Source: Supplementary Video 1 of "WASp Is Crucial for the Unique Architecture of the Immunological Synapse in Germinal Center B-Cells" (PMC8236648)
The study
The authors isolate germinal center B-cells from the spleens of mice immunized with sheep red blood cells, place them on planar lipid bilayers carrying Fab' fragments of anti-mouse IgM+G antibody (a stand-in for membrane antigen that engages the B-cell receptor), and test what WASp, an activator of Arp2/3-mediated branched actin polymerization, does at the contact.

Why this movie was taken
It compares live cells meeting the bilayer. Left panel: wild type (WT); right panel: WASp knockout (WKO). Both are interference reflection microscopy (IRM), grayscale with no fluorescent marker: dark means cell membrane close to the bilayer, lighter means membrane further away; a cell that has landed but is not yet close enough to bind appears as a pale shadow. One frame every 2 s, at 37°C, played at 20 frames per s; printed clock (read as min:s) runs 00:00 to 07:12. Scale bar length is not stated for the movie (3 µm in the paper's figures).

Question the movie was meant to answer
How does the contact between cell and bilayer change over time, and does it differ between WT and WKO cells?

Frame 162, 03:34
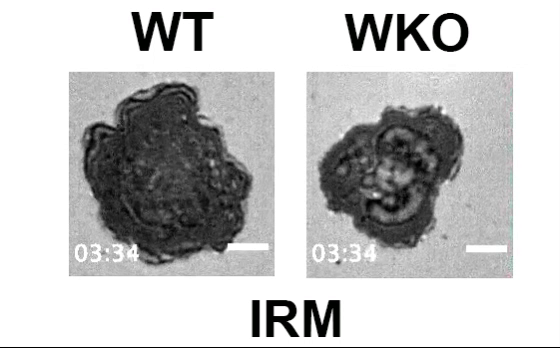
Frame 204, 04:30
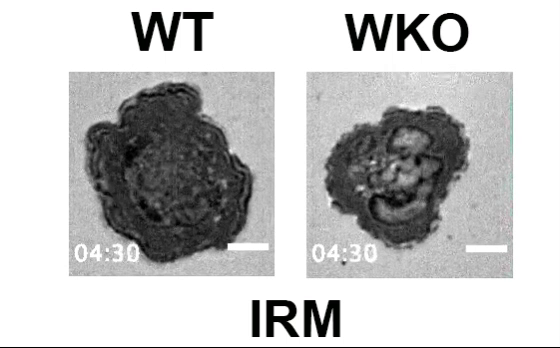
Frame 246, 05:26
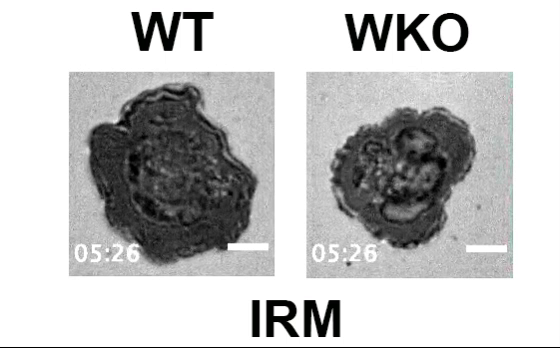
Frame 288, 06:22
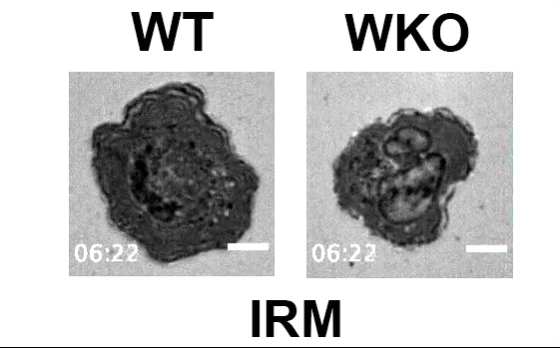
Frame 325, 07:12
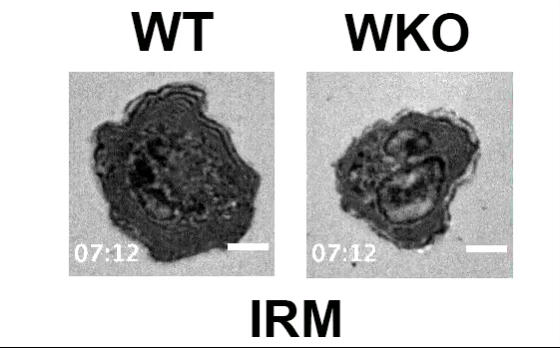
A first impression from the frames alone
Lifted pockets coarsen and merge into two smooth, dark-rimmed compartments with dark cores. Seen: at 05:32 there are separate upper, central and lower pockets. The lower one swells by 05:44-05:56, its boundary with the central one breaks by 06:08, and by 06:34-07:12 two rounded compartments remain, each with a dark core. Fewer, larger, rounder domains resemble coarsening of fluid blisters sealed by adhesion (inference). Other untested possibilities are a lobed nucleus or large vacuole pressing near the ventral membrane and adding its own reflection, or inward actomyosin pull. The dark cores may be a higher interference order or real contact.

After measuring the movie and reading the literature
A contact wall fades, shifts, and returns
Under the one WASp-lacking B cell filmed, the dark strip between two lifted pockets faded in its middle once, for under a minute, and returned about half a micrometre away, so the dark core of the lower 'merged' pocket is that displaced strip, and the pockets did not become steadily fewer or larger overall.

The movie holds one WASp-knockout cell and one event, and no other movie can test it. Height, organelles and trapped fluid are unmeasured, so cause stays open.

A B cell meeting antigen on a bilayer keeps parts of its underside close to the surface and other parts lifted. Here the lifted patches are large. The first reader saw them swell and fuse into two rounded compartments with dark cores, resembling coarsening blisters.

The shapes are real. The lower pocket enlarges from about 5:45, and by about 6:20-6:40 one dark rim encloses it and the central pocket. Background is steady and drift slow.

The fusion is only partial. The dark wall between these pockets moves about 0.5 µm and becomes the dark core of the joined pocket. In its middle, brightness stays low in every sample from frame 165 to 257, rises to that of adherent membrane or just above at frames 261-277, then falls again, though not to its earlier darkness. Lifted domains do not become consistently fewer, and pale area is flat. Coarsening is not supported.

Are dark cores contacts? The Lifeact movie shows the same cells, with matching outlines. Two of three cores carry an F-actin peak; the right part of the lower core does not. For those two, contact is more likely than a tall dome (inference). As a general rule it is weak. Across the knockout cell, F-actin is only slightly higher where IRM is dark, and in the last window 3 of 12 dark spots carry a focus; wild type is similar or weaker.

At the left core, darkening preceded the F-actin focus by about 13 s. I tested that order on 65 darkening events. Lifeact rose in 13, where chance predicts about 7, fell in 9, and rose late in only 5. I drop it as a rule.

The best account is local loosening and re-contact of one strip (0.6). A nucleus or vacuole could shape the pockets. Dark-zone cells also have pale patchy contacts, and the live cells carry no zone label.

The paper partly contains this. Fig. 2C prints this cell at 5 and 7 min; Fig. 6F shows similar pockets in another knockout cell. The authors report rarer, shorter-lived actin foci and an unstable adherent margin. Supplementary Figs S3 and S4 add fixed cells and controls only. What remains new is a description of one wall shifting once.

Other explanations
1. Coarsening of sealed fluid blisters: for, smooth rims, larger lower pocket, joined outline. Against, no consistent fall in number or rise in area, and the wall persists. Volume unmeasured. About 0.1.
2. Dark cores as a second interference order (taller dome): against at 2 of 3 cores (F-actin peaks in TIRF). Not excluded at the right core: dark 65.9 vs pale 58.6, about 1 SD above shifted controls. About 0.15 for that core.
3. Nucleus or vacuole near the ventral membrane shaping the pockets or adding reflections: for, the bilobed smooth outline and low F-actin. No marker. About 0.15 as main cause, more as contributor.
4. Actomyosin pull: no data; cannot tell.
5. Cell type: fixed dark-zone cells have pale patchy contacts (Fig. S3), and the live cells carry no zone marker in the movie, so zone identity could contribute to pocket size; it does not explain the event.
6. Drift, focus or repeated frames: background 196-197 and dust drift about 6 px, smooth; the wall moves while the lower rim stays. About 0.02.

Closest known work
PMC8236648 (opened; nearest): same cell and IRM reading, actin foci on dark IRM, unstable adherent margin in WKO. Left as new: only the description of one wall fading and shifting between two pockets.
PMC10715734 (opened, passages): IRM and Lifeact TIRF of naive splenic B cells on Fab'-PLB, including WKO; contraction and actin foci. The passages I read do not mention lifted pockets.
PMC3818172 and PMC4355629 (abstract openings only; not opened): N-WASP in BCR signaling; WASP-dependent actin foci in T cells.
Searches on blister coarsening, trapped fluid and nuclear imprint in IRM found nothing close; the search covers titles and abstracts only.

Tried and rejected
Contact-first, actin-later (my own lead from the left spot, about 13 s lag): tested over 65 darkening events, mean Lifeact change 2.4±1.7 (SEM), not distinguishable from chance; dropped as a rule. Dark IRM spot = actin focus as a rule: 0-4 of 9-15 minima per window in WKO and 0-5 of 3-12 in WT; rejected. In the reverse direction, Lifeact foci lie on locally darker IRM in 31 of 48 focus-counts in WKO and 66 of 94 in WT (windows pooled, foci may be recounted): a weak tendency, not WKO-specific. Minimax bottleneck between pocket centres: noisy and no clear event, since paths go round the wall. Fab' as a binding test: r -0.02 to -0.21, banded image; not used. Pale-domain counting: no consistent trend. Acquisition artefact: rejected.

